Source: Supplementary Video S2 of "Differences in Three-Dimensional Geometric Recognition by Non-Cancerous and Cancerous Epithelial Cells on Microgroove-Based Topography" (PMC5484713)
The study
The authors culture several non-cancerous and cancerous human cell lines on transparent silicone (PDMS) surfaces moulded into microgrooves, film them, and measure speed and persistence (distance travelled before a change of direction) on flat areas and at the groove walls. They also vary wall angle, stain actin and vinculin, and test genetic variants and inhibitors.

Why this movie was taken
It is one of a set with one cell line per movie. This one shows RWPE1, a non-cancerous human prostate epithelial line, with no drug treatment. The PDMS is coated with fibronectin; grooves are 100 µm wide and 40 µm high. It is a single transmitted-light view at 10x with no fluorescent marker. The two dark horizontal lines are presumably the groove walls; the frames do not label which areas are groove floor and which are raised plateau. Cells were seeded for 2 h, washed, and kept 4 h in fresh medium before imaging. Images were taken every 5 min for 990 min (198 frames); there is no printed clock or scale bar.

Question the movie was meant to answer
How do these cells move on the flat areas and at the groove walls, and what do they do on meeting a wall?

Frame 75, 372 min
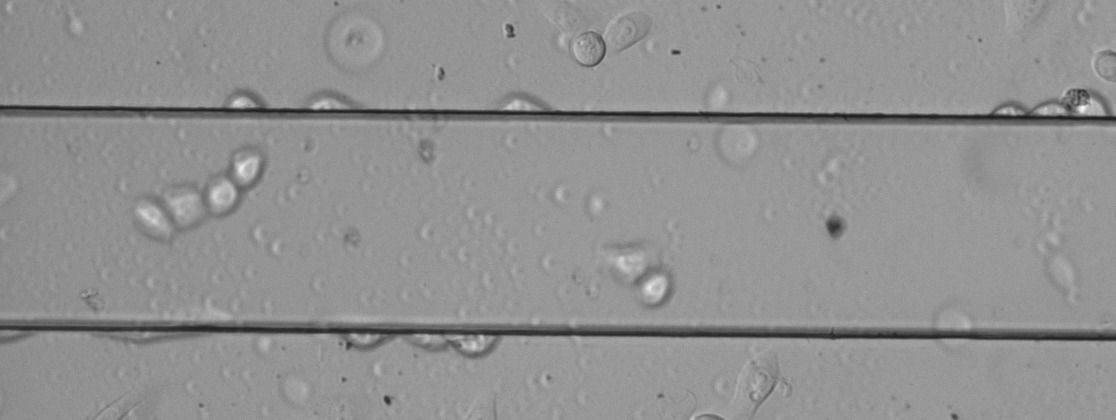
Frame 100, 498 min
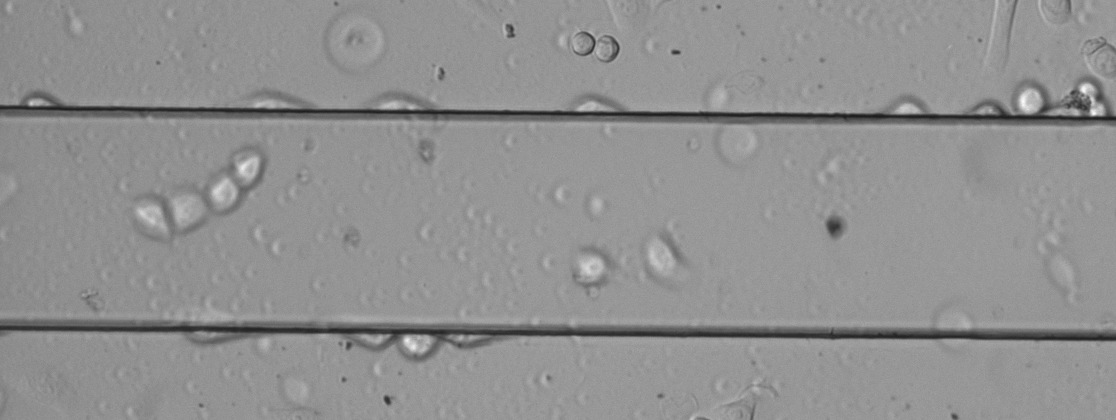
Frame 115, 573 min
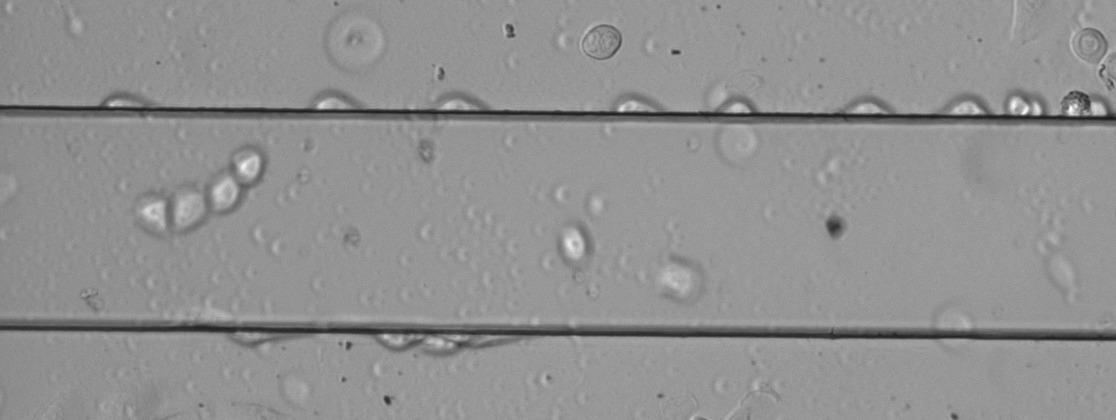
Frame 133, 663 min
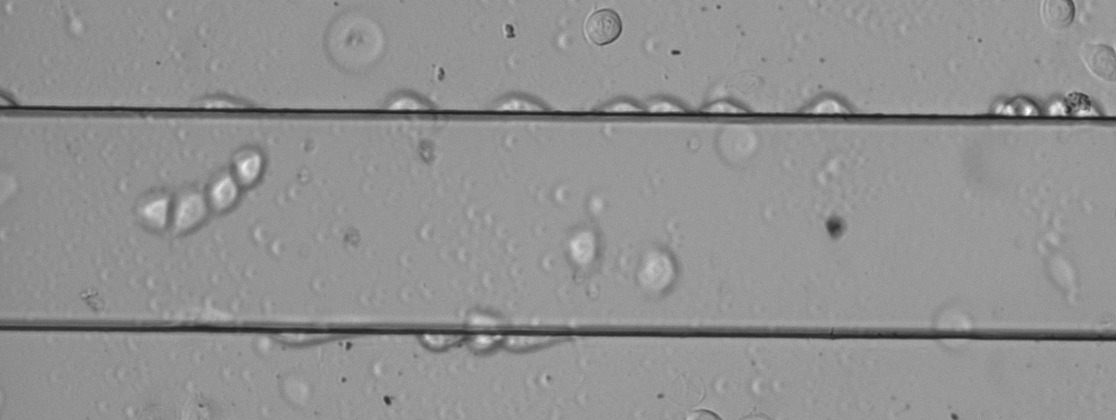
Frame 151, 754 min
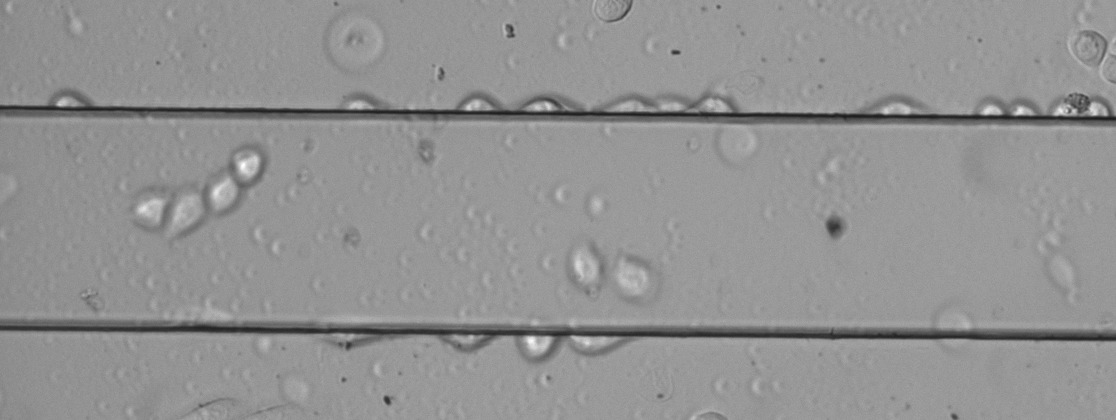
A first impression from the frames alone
Wall cells pass one another far more readily than a single-file track should allow. Opposed cells overlap into one outline and reappear as two on exchanged sides, clearly by 432 min and probably at about 538, 663, 704, 754 and 789 min, against two clear reversal episodes (412 and 859 min). On narrow adhesive lines non-cancerous epithelial cells are reported to reverse or stick more than slide. A 40 µm wall is not really one-dimensional: its height is hidden in projection and could give cells an upper and a lower lane. If so, reversal should happen at equal heights and passing at different heights.

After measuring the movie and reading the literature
Normal prostate cells pass each other on walls
In one movie of non-cancerous prostate cells crawling along the foot of a 40 µm wall, 7 of about 10 readable head-on meetings ended with the two cells on each other's far side; how they get past was not seen.

Three things could not be tested: cell height is not recorded, the cells are unlabelled, and there is no flat-line or shallow-wall RWPE1 baseline. The claims below are limited to one movie of RWPE1.

Cells that meet head-on on a narrow track can reverse, stick, walk past or chain. The source paper reports walking past only for highly cancerous cells, in Video S8, and draws non-cancerous cells in single file at the wall foot. Video S2 does not fit that contrast. Wall kymographs show X-shaped crossings, and enlarged strips give 7 passes out of about 10 readable contacts, by nine re-used cells, with at least two tangles unreadable. Five of the first reader's six times hold; two passes were added. Neither of its two reversals is a clear head-on one, but one clear and two weaker reversals exist.

Are they real passes? In strips the two outlines merge and separate. The occupied wall length dips and recovers cleanly in two events, dips in three more whose before or after values include a neighbour, and is diluted in two. It does not dip in the one usable reversal; the other two reversal controls were uninformative. Speeds favour passing in three of five upper-wall events and do not help in two, and the hand-read tracks already assume identity. I put real passing at about 90%.

How do they pass? That is inference. At overlap the outline gets no thicker away from the wall in five of seven passes; one bulges clearly outward and one is unreadable. Brief stacking along the hidden wall height is the simplest reading, and one fixed RWPE1 cell about 20 µm tall on a 40 µm wall leaves room. Thinning of one cell would look similar. The stronger proposal, two lanes with equal height causing reversal, got no support: edge sharpness, a weak proxy, did not separate passes from reversals.

Other movies help little. RWPE2 shows one probable and one possible crossing, but another meeting in which the cell turned back. MCF-10A shows no clear pass in two contacts. Three opened movies were not scored and two not opened, so nothing here compares cancerous with non-cancerous cells.

All five main figures were viewed; the supplement was read as text only, and its captions mention no collisions. The closest opened paper is the source itself; a 2020 study on acute-angled walls says normal cells run along walls until they collide. Milano 2016 could not be opened. Walk-past is a known outcome. What is left as new is a count of it in a non-cancerous line on an upright wall, and a caution against reading it as malignancy.

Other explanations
Rebound with mistaken identity: about 8% as the general explanation. Against: outlines merge to one in the strips, and speeds would have to be swapped in the 3 of 5 events that discriminate. For: unlabelled cells, ~10 min sampling, identity partly assumed, L2xR2 and L3xR3 speeds do not help, and only one usable reversal control.
Sidestep on the floor: fits lower-2; not the five passes without thickening. About 20% as the general route.
Thinning or flattening of one cell against the wall without lanes: one cell looks faint and flat during crossings. About 35%, and overlaps with stacking.
Cells on different structures (one on the plateau rim): outlines stay on the floor side of the line; <5%.
Crowding or a particular cell subset: cannot be excluded, one field with re-used cells.
Line-specific behaviour: MCF-10A shows 0 passes of 2 contacts, too few to decide.

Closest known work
Nearest opened: PMC5484713 (source): same movie and walls, passing stated for MDA-MB-231 only. Left as new: 7 of about 10 readable contacts passing in non-cancerous RWPE1, mostly without outward thickening.
PMC7145876 (2020 microgroove study with acute wall angles; opened by keyword only): normal cells run along walls 'until they collided with other cells or entered the mitotic phase'; the one passage returned gives no outcomes.
PMC5161303 (opened by passages): model of collisions on flat stripes, with reversal, sticking, walk-past and chaining; cites about 2% walk-past in neural crest; passing is side by side, with no vertical dimension.
PMC3773336 (opened by passages): 22 µm lines, neural crest, walk-past defined as an outcome.
PMC4850354 (Milano 2016): not openable; known only from its description in PMC5161303 (MDA-MB-231 walk-past varies with width; E-cadherin lowers walk-past). It may contain relevant non-cancerous rates.

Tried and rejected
Edge depth/width as a height proxy: no separation. 412 min as a head-on reversal: rejected. 859 min: ambiguous tangle. 538 min: unreadable. Two of three reversal footprint controls: uninformative (saturated or leaking window). Speed continuity: discriminates in 3 of 5, fails or is neutral in 2, partly circular. S6 and S8 wall kymographs gave no readable tracks; S7 seen in four frames only. My first draft's statement that five footprint dips were uncontaminated is withdrawn.

